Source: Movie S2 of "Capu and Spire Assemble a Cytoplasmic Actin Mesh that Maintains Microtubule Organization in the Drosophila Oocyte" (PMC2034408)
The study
The authors examine how the actin regulators Cappuccino, Spire and Profilin relate to actin, microtubules and cytoplasmic movement in the Drosophila oocyte during mid-oogenesis, using mutants, GFP-tagged transgenes, drug treatments and live imaging.

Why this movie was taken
It is one of a pair of time-lapse movies of labelled microtubules in stage 9 egg chambers; Movie S1 is the wild-type counterpart. Here the egg chambers are mutant for spire (spireRP, described as a null allele, over the deficiency Df(2L)Exel6046). They express Tau-GFP, which labels microtubules (green). Red is yolk autofluorescence, used to show the oocyte cytoplasm. Two egg chambers are in the same field, one above the other, both with the oocyte posterior to the right. One image every 30 s for 900 s (31 frames); the printed clock runs from about 1.8 s to 902.8 s. The printed label gives a single Z value (74.69, no unit). No scale bar is given.

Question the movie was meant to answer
How do the microtubules and the yolk-containing cytoplasm of spire mutant stage 9 oocytes behave over about 15 min?

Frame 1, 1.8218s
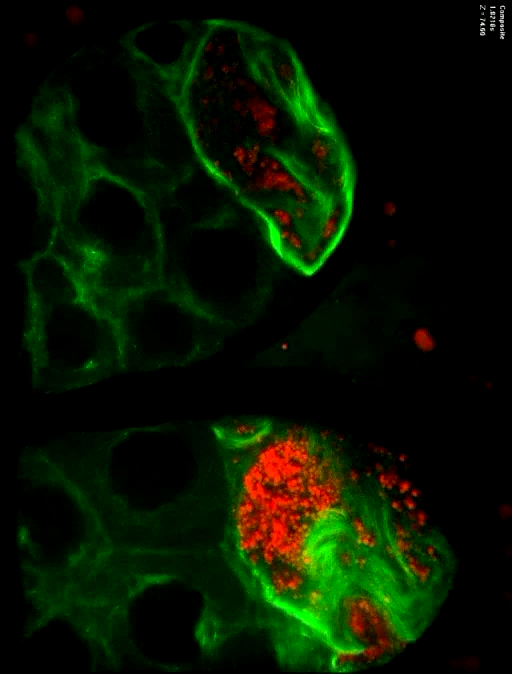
Each egg chamber is a germline syncytium: large nurse cells, whose nuclei appear as dark voids excluding Tau-GFP, supply the oocyte at the posterior through ring canals, while the surrounding follicular epithelium is barely labelled here. From other work, a wild-type stage 9 oocyte has a loose microtubule network, densest anteriorly and along the lateral cortex, with a slight bias of plus ends toward the posterior. Kinesin uses it to carry *oskar* mRNA posteriorly, and the cytoplasm moves only slowly. Fast streaming along parallel microtubule bundles normally waits until about stage 10B. Spire nucleates actin filaments, so its loss tests whether actin helps to hold off that later state.

In both oocytes the microtubules are already gathered into thick, aligned bundles. In the upper one they line the cortex and cross the interior as long tracts; in the lower one they curve through the middle and posterior cytoplasm in a swirl. Yolk is unevenly sorted, packed into a dense anterior mass in the lower oocyte and into scattered clumps in the upper. Bent bundles and displaced yolk are what flow would probably produce, with kinesin dragging cytoplasm along the tracks, but a single frame cannot show movement. Successive positions of yolk granules and bundles will test this.

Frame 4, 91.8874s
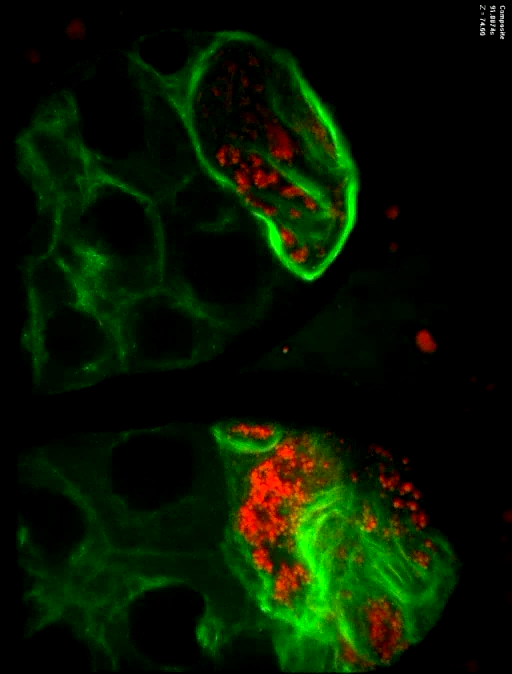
The oocyte cytoplasm is streaming, and the microtubules move and bend with it. In the lower oocyte, the anterior yolk travels together toward the lateral cortex next to the small microtubule-lined corner pocket, covering roughly 3% of the oocyte's length every 30 s. The central bundle swells over 90 s into a broad arc that advances toward the anterior and that same cortex. The yolk mass narrows and breaks into clumps, more yolk appears in the pocket, and the bright bundle on the anterolateral cortex frays and fades. In the upper oocyte two streams run oppositely: yolk on the side away from the nurse cells moves toward the narrow end, where the brightest cortical bundle lies, while yolk on the nurse-cell side moves back. A central tract persists, and loose bundles on the far side draw in against the cortex.

Nurse-cell outlines barely change, so drift of the chamber cannot explain this. Kinesin walking on microtubules probably drags the cytoplasm, whose flow in turn sweeps the filaments into alignment, reinforcing the stream. Without Spire's actin, little may resist that loop. Kinesin itself is not tested here.

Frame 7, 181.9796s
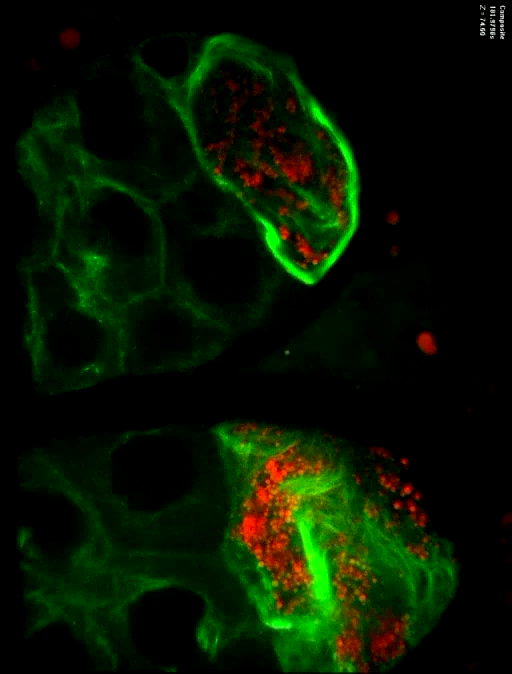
The flow is now remodelling the tracks it probably depends on while mixing the yolk. In the lower oocyte, the central arc parts at its bend within 90 s. One limb tightens into a thick, nearly straight rod and the other becomes a separate transverse band, with yolk granules filling the gap. Shear from the stream probably pulls the filaments taut and parallel, and kinesin-driven sliding of microtubules, known from other work on oocytes, could contribute. The apparent break could also be the bundle bending out of this plane.

The anterior yolk mass loosens into individual granules, and more appear on the posterior side of the rod. The anterior-corner pocket loses its sharp microtubule border and much of its yolk. Yolk along the posterolateral edge hardly moves, so the motion is internal and uneven.

In the upper oocyte, yolk clumps disperse into previously sparse cytoplasm and the central tract shortens and dims, but the cortical bundle persists, suggesting firmer anchorage there.

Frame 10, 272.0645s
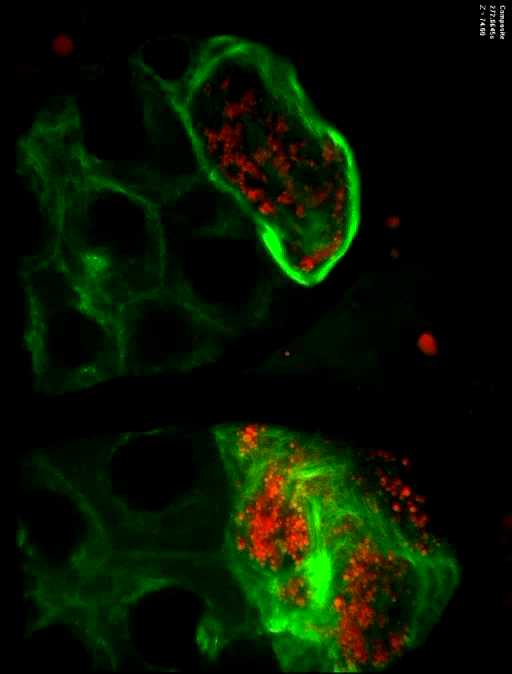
The stream keeps dismantling and rebuilding the interior microtubule bundles, so few keep their form for more than two or three minutes. In the lower oocyte, the rod frays at the end nearer the transverse band within about 60 s, while its other half shortens into a thick, bright stub. The filaments are probably being pushed together and splayed by flow, though tilting into the optical plane could also brighten the stub. On the rod's posterior side the cytoplasm now turns as an eddy: granules run along the rod and curve toward the posterior cortex, the yolk there swells into a large mass, and the middle is left poor in yolk. The anterior yolk, still moving toward the pocket-side lateral cortex, regroups into compact clumps and refills the anterior corner. The flow therefore carries and regroups yolk without yet mixing it evenly.

In the upper oocyte, where the opposed streams continue, the internal tract dissolves into haze as yolk shifts toward the nurse-cell side and lines the posterior cortex. Part of the lateral cortical bundle also loosens and spreads inward, so the firmer anchorage I inferred there is at best local.

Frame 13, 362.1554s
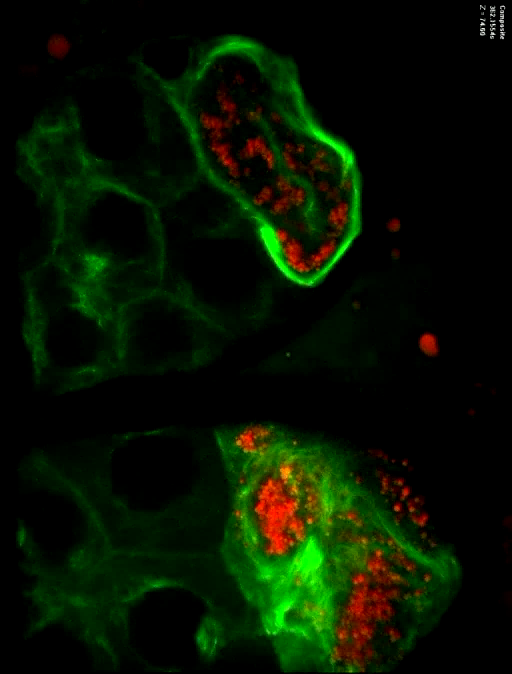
The lower oocyte's streams now pack yolk and bend microtubules around it. The posterior yolk circles as an eddy: granules run along the remnant of the rod, curve across to the posterior cortex and turn back along it, although the far side of this circuit lies beyond the field. Its mass loosens as granules scatter toward the lateral cortex, where a long tract sharpens, probably aligned by shear. The anterior yolk compacts into an oval as filaments curve around it, but its granules all move toward the pocket-side lateral cortex, so it is a packet carried by a stream. The transverse band blurs into haze, while the bright stub shortens and its straight extension splays. A small yolk clump beside it gives way to microtubules.

In the upper oocyte, a wavy central tract emerges from the haze over about 90 s, with yolk clumps on both sides. More yolk gathers at the narrow end near the bright cortical bundle, where the far-side stream has been delivering it. The bends could come from flow or motor-driven buckling. The tract's return means that the earlier "dissolving" may partly have been a shift out of the plane. The cortical bundle near that end holds its position, so anchorage there does seem locally firm.

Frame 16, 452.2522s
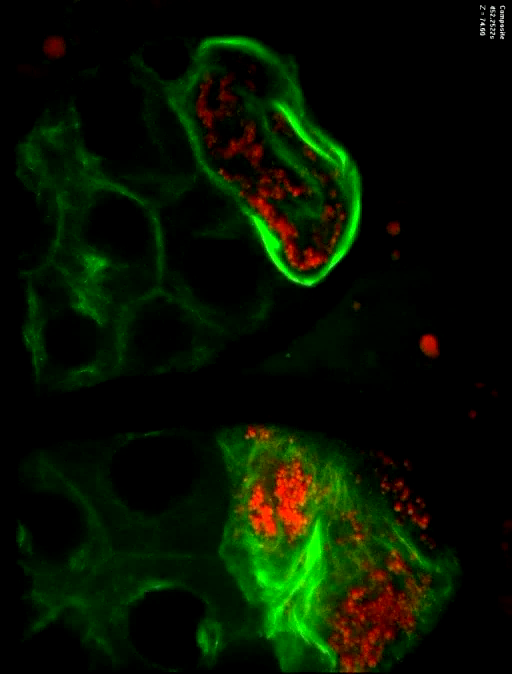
The flow is redrawing the microtubule tracks at both the cortex and the interior. In the upper oocyte, a bundle separates progressively from the cortex facing away from the nurse cells, until a bright inner strand runs beside the dimmer cortical layer. The wavy central tract straightens alongside it, as tension or shear would do. Yolk thins between these strands and collects in a file along the nurse-cell side, where the return stream runs away from the narrow end. The bright cortical bundle there stays put, so anchorage probably varies along the cortex, though strands entering from another depth could mimic peeling.

In the lower oocyte, the bright stub draws out into a tapered spike, continuous with several bundles that align behind it, probably combed by flow or slid by motors. Granules gather steadily on the nurse-cell side of the anterior yolk, forming a second lobe where curved filaments had been, and both lobes are carried toward the pocket-side lateral cortex. The posterior eddy keeps turning as its yolk broadens, while the lateral tract thins.

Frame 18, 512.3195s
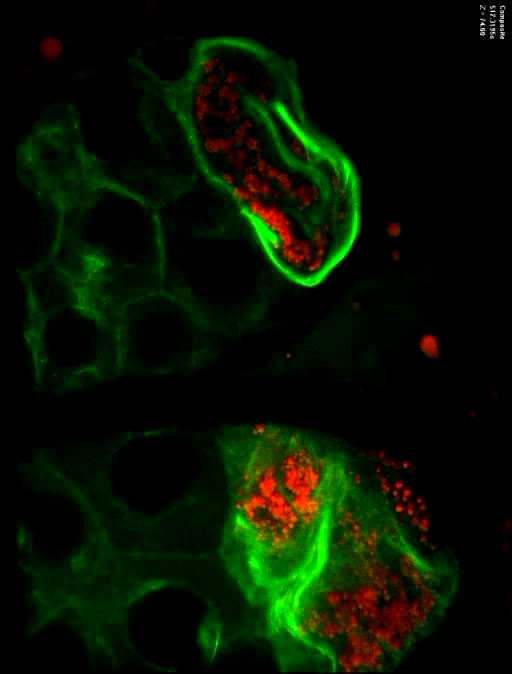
The moving cytoplasm is drawing short microtubule bundles into longer, continuous tracks. In the lower oocyte, the tapered spike lengthens over 60 s and joins filaments running toward the lateral cortex. With a band that brightens at the anterior margin, it now forms a deep cup around the anterior yolk. Granules keep filling the second lobe, which spreads around a yolk-poor centre, while a thin microtubule strand persists between the lobes. Both lobes travel the same way, toward the pocket-side lateral cortex, so the strand is probably carried along between them and does not divide opposed streams. The posterior yolk, still circling, spreads toward the base of the cup.

In the upper oocyte, the central tract brightens and lengthens into an S-shaped band following the peeled strand, and a yolk clump between the two slides toward the narrow end. Shared flow or motor-driven buckling could produce the matching curves. The bundle on the nurse-cell side, which I had called firmly anchored, now splits, with a tapered end projecting inward, so its anchorage is only partial.

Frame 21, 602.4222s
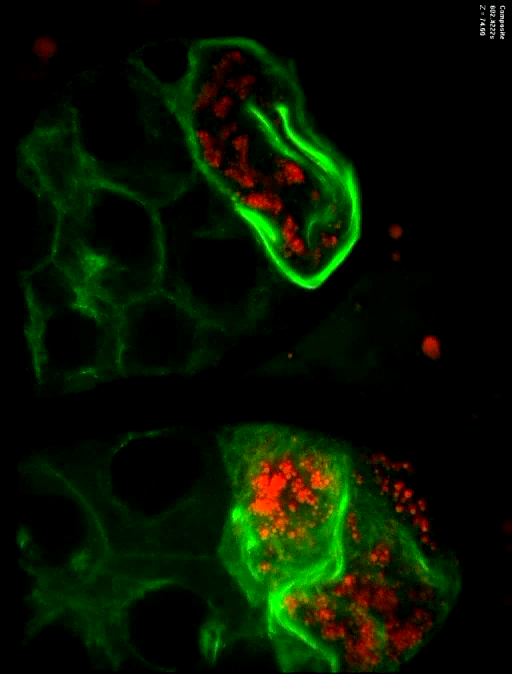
The flow is now folding the tracks it had drawn out, so alignment and bending alternate. In the lower oocyte, the smooth side of the cup sharpens over 90 s into an angular zigzag, its elbow pushing posteriorly while the bundle narrows. The fold lies between the oblique anterior stream and the posterior eddy, whose differing directions would probably buckle it; motors compressing a bundle held at its ends could do the same. Granules from the posterior yolk reach the outer side of the fold as that mass breaks into clumps.

Inside the cup, the strand between the yolk lobes disappears and the lobes merge. A few granules appear at the cup's base, moving inward to follow the anterior yolk, while the band on the anterior side frays into patches.

In the upper oocyte, the S-shaped band brightens and straightens alongside the peeled strand, and its far end resolves into a small hook. Yolk that had lined the nurse-cell side splits into separate clumps that drift away from the narrow end. The split cortical bundle there stays in place, consistent with partial anchorage.

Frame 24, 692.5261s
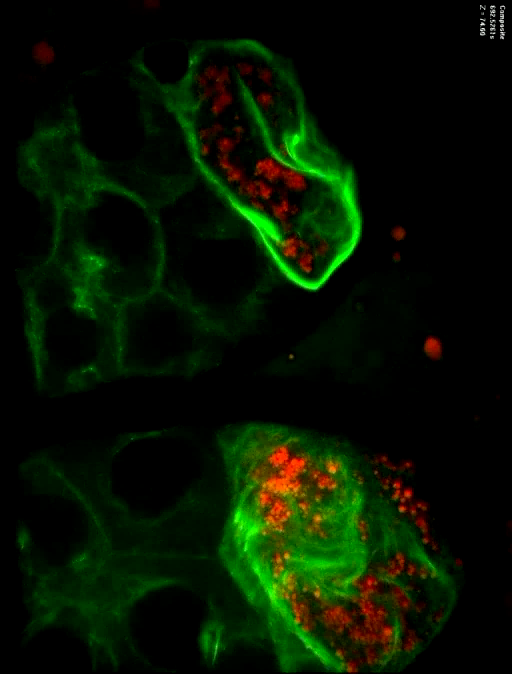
The lower oocyte is undoing its fold within 90 s: the zigzag broadens and splays into a fan of fine, parallel filaments across the cup's base. Its posterior-side limb dims, while the other limb straightens and links with the frayed anterior band into one long tract along the nurse-cell side. Shear there probably combs filaments from both bundles into line, so bundles exchange partners rather than persist as units. A file of granules now passes between this tract and the fan, moving from the posterior yolk into the cup, so the two yolk pools are connected by flow. The merged yolk breaks up again, and thin filaments arc through the posterior yolk.

In the upper oocyte, the strand peeled from the cortex steadily shortens toward the narrow end and curls at its free end, while the neighbouring central tract reaches farther the opposite way. Yolk moves in the same two opposed directions on the far and nurse-cell sides, so counter-running streams probably carry the strands, with motor-driven sliding also possible. The small hook dissolves into haze, and the nurse-cell-side cortical bundle still holds.

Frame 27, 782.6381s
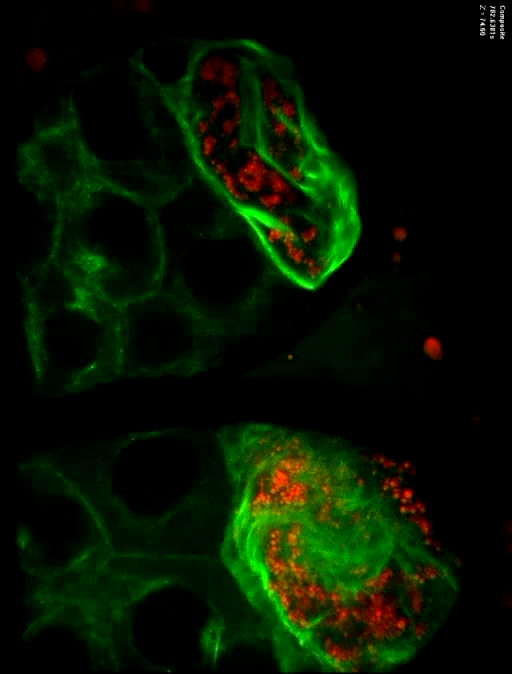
The lower oocyte's streams have drawn the fan into a broad swirl, with microtubules in the middle and yolk around them. Over 90 s, filaments from the anterior cortex sweep across the oocyte and curve into the fan, cutting the remaining anterior yolk clump off from the file of granules. That file widens into a crescent continuous with the posterior yolk. The swirl is not one rotating stream: granules at its nurse-cell edge cross obliquely toward the pocket-side lateral cortex, while those below it run toward the posterior, so flow parts around the swirl and probably bends filaments both ways. The arcs through the posterior yolk disappear as bundles brighten at its edge, whereas posterolateral yolk barely moves.

In the upper oocyte, the peeled strand's curl tightens, then unravels into haze by the cortex, and yolk occupies the space it left. The central tract widens and kinks sharply, probably by buckling between the opposed streams, while the adjoining cortical layer thickens and frays inward. On the nurse-cell side, the split bundle swings farther inward and yolk enters the gap, so its base holds while its free end yields to the flow.

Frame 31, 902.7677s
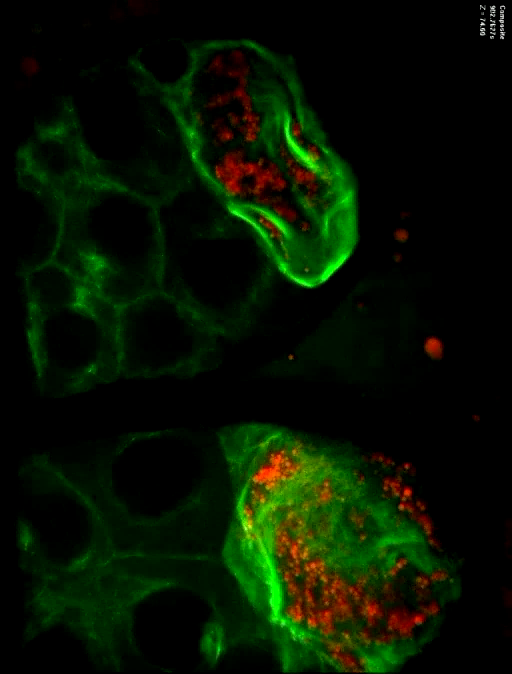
The flow is still breaking tracks and building others as the movie ends, so neither oocyte settles in 15 min. In the upper oocyte, the kinked central tract gives way: its limb toward the cortical layer thins and vanishes within about 60 s, yolk crosses the gap, and the other limb spreads into haze. A faint strand nearby thickens steadily into a bright S-shaped bundle, probably by gathering filaments and buckling. The cortical layer briefly curls into a loop that then opens. The nurse-cell-side bundle arches from its fixed base as yolk leaves the pocket beyond and diffuse microtubules fill it.

In the lower oocyte, the swirl loosens as the yolk crescent broadens into it; the posterior eddy fades and its yolk streams toward the posterior. The anterior clump shrinks, and granules along the anterior margin partly reconnect it with the crescent. Posterolateral yolk stays put.

In the wild-type movie from the same study, yolk at the same stage scarcely shifts between images and no thick interior bundles form. The streaming here therefore looks premature, as expected if Spire's actin normally restrains it, though actin and kinesin are not seen.

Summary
In a stage 9 oocyte, kinesin moves cargo along microtubules, and motor-driven flow can in turn bend and align those microtubules. Other work shows slow, uncoordinated movement at this stage in wild type and fast streaming from about stage 10B; *spire* loss brings faster, more coordinated flow early (PMC13648917). In these two *spire* mutant oocytes, microtubules were already bundled at 2 s, and yolk and bundles moved together throughout. In the lower oocyte, anterior yolk streamed steadily toward one lateral cortex, and the posterior yolk turned as an eddy from about 180 s until it faded after 780 s. Its central bundle became an arc (92 s), a rod (182 s), a stub (272 s), a spike (452 s), a cup (512 s), a zigzag (602 s) and a swirl (783 s). In the upper oocyte, streams on the far and nurse-cell sides ran oppositely for the first five minutes or so; the nurse-cell-side stream then continued while the far-side one weakened and later returned. A strand peeled from the cortex by 452 s and curled by 693 s. Nurse-cell outlines hardly changed. Kinesin-driven drag, with flow aligning filaments, probably explains this, but neither motors nor actin were seen.

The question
The movie answers this clearly: over 15 min, microtubule bundles move, bend, split and rejoin, and the cytoplasm streams with them. Lower-oocyte yolk typically moves about 3% of the oocyte's length per 30 s, against about 0.2% in wild-type Movie S1, where yolk stays evenly spread, the strongest Tau-GFP is a steady anterior band and no thick interior bundles form. That supports premature streaming, though only one wild-type and two mutant chambers are compared, and a rescue is needed to confirm the cause. Flow organisation is partly answered: opposed streams and an eddy are resolved, but with one plane and no scale bar, absolute speeds and complete circuits are not, and some changes may be movement in depth.

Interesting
1. Posterolateral yolk granules in the lower oocyte barely move (2–903 s) while nearby yolk streams. They lie where Tau-GFP is only slightly above background, so they may sit at the cortex as newly internalised yolk, or outside the oocyte. The stillness is clear, its cause uncertain. A membrane marker and labelled yolk uptake with faster z-stacks would locate them.

2. The nurse-cell microtubule network stays almost fixed, including a small ring-like structure beside one nucleus, although these cells share the mutation and connect to the flowing oocyte. Wild-type nurse cells look equally still here. In other work individual microtubules glide through nurse cells by dynein (PMC8896832), so it is the overall network that holds its shape. Spire loss alone may not mobilise it; oocyte-specific motor activity or organisation may be needed. I am fairly sure of the contrast, not the reason. Kinesin imaging and photoconverted tubulin in both cell types would test it.

3. The upper oocyte's nurse-cell-side bundle splits at about 512 s, then keeps a nearly fixed base while its free end swings inward (602–903 s). This suggests local cortical anchors that survive without Spire. Shot, which ties Patronin to cortical actin (PMC4943857), is a candidate. I am moderately sure, since depth changes could mimic it. Volumetric imaging with Patronin or Shot markers, and laser cutting at the base, would test it.

